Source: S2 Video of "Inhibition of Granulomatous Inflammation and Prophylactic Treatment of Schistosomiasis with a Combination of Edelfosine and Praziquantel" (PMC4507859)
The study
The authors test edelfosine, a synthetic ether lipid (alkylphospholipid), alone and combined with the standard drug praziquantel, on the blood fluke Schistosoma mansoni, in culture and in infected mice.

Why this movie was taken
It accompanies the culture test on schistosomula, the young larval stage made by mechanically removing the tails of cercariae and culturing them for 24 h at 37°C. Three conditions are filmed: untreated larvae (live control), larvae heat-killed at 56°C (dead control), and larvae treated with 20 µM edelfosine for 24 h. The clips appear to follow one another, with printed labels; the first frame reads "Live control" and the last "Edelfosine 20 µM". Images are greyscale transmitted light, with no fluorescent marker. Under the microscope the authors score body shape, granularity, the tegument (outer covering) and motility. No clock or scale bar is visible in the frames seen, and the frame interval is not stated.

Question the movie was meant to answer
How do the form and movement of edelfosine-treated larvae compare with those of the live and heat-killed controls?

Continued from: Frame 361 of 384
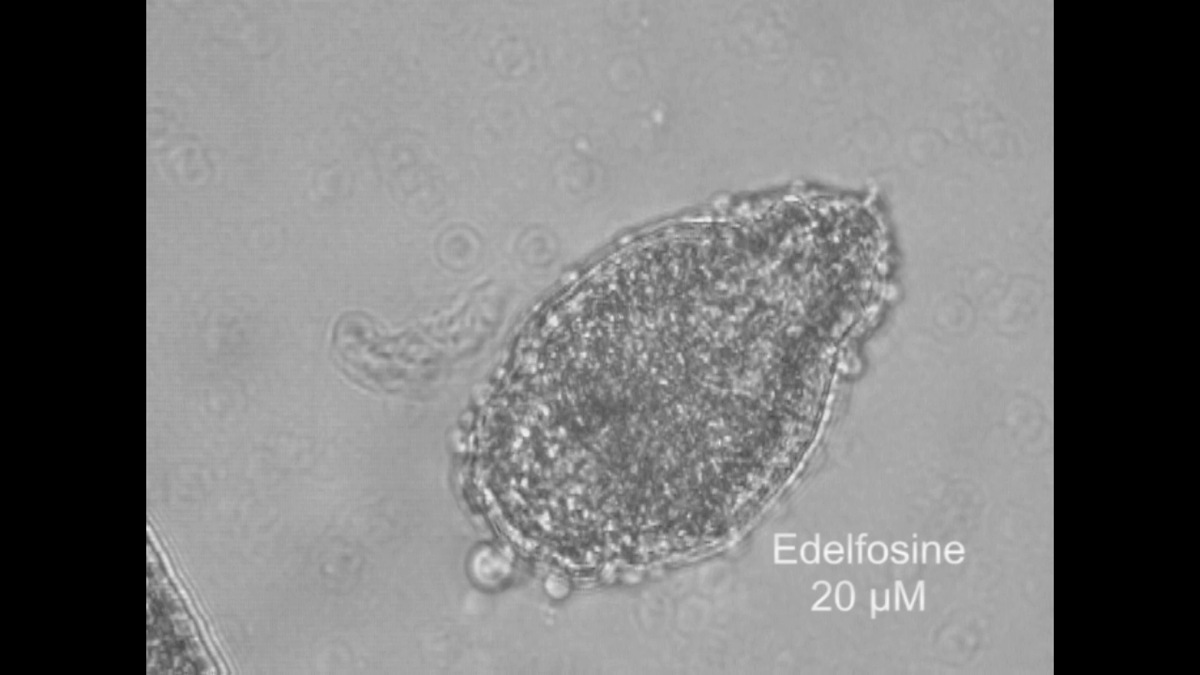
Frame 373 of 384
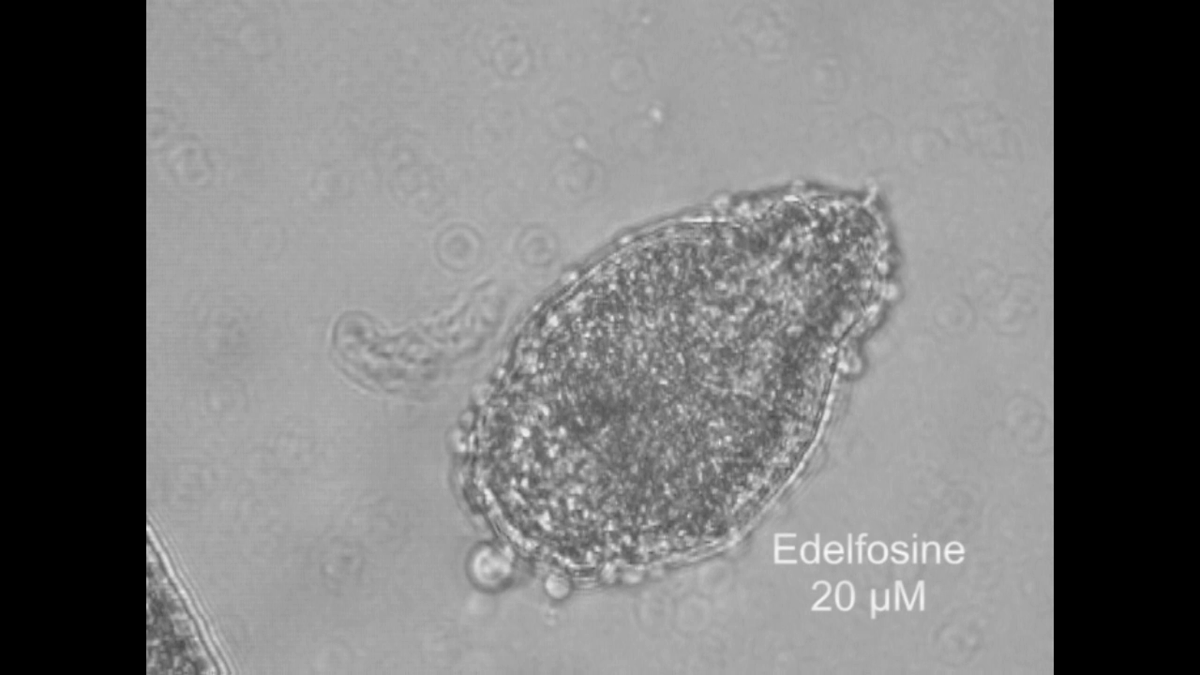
The edelfosine-treated larva shows no contraction. Its muscles neither lengthen nor shorten the body noticeably, the blebs and larger vesicles stay attached at the same size, and bright granules at the narrow end and along the flank keep their arrangement. The narrow end and its projection go on creeping in the same direction as before, by only 0.1 to 0.2% of body length, with no reversal or rhythm of the kind a working muscle wall would give. One bright speck in the medium may have crept very slightly, too little to add to the earlier evidence that the image is live.

Taken together, the treated larva matches the heat-killed control in its lack of contraction and its dark, granular interior. The covering differs: many small blebs over a largely continuous contour, instead of broad detached blisters. That pattern fits scattered membrane damage by the lipid, probably with loss of ion balance and contraction, but the movie cannot show the mechanism or separate death from deep paralysis.

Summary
The schistosomulum moves by working circular and longitudinal muscles against soft, nearly incompressible tissue. The tegument, a continuous syncytium, encloses this system and must stay flexible and maintain ion balance. Frame numbers give the only timing, each picture is held for 12 or more frames, and each clip shows a different animal.

The untreated larva (frames 97–169) lengthened by about 6% by frame 133 as both ends moved away from a steady mid-body, while one end narrowed and bent sideways; it then shortened by about 1% by frame 169. Its tegument stayed smooth and its interior translucent.

The heat-killed larva (193–277) had two broad blisters where its covering had lifted from shrunken, dark, granular tissue. Nothing contracted or visibly swelled, as expected if heat had denatured its contractile proteins; only a passive-looking creep of a few tenths of a percent of body length occurred.

The edelfosine-treated larva (289–373) was short, pear-shaped, dark and granular, with many small surface blebs and a few larger vesicles. It never visibly contracted, its narrow end crept by about 0.4% of body length, and its blebs stayed stable. Most damage therefore probably arose before filming, perhaps through lipid insertion into tegument membranes. In adult worms edelfosine accumulates mainly in the tegument, permeabilises membranes and impairs motility (PMC4193788).

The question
The edelfosine-treated larva resembles the heat-killed control in motility and granularity: it is dark inside and shows no contraction from frame 289 to 373, whereas the live larva lengthens and shortens between 97 and 169. Specks creeping past it by frame 325 show that its stillness is not just a held image. Its covering differs from both controls, with scattered small blebs instead of the live larva's smooth edge or the dead larva's broad blisters (193, 265).

The movie answers the question partly. The contrast is clear for these animals, but essentially one larva represents each condition, the clips are short, and death cannot be separated from deep paralysis. A second treated larva, partly in view, is equally still and dark, but the stretch of its edge that shows is smooth.

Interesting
1. Edelfosine and heat damage the covering differently: many small blebs versus two broad blisters. The lipid may weaken outer membranes locally, while heat detaches larger sheets. I am fairly sure of the difference in these two animals, but not of the cause, and the unblebbed edge of the second treated larva warns that blebbing may vary. Electron microscopy and membrane dyes across many larvae and earlier times could test it.

2. The treated larva is short and pear-shaped. This could be sustained contraction, perhaps from calcium entry, or swelling after ion balance fails. In the authors' companion movie of 24 h cultured larvae, one larva shortens by about a third and re-extends, so a short body alone is not a sign of damage; failing to re-extend is. I am unsure of the cause, because its starting shape was not filmed. Filming from drug addition with a calcium indicator, measuring volume, and trying calcium-free medium or a muscle relaxant would help separate these.

3. A granular, curved fragment lies beside the treated larva and stays put from frame 289 to 373. It could be shed tegument, which might expose surface antigens to immunity, or unrelated debris. My confidence is low. Labelling the tegument before treatment and following release over time would test its origin.

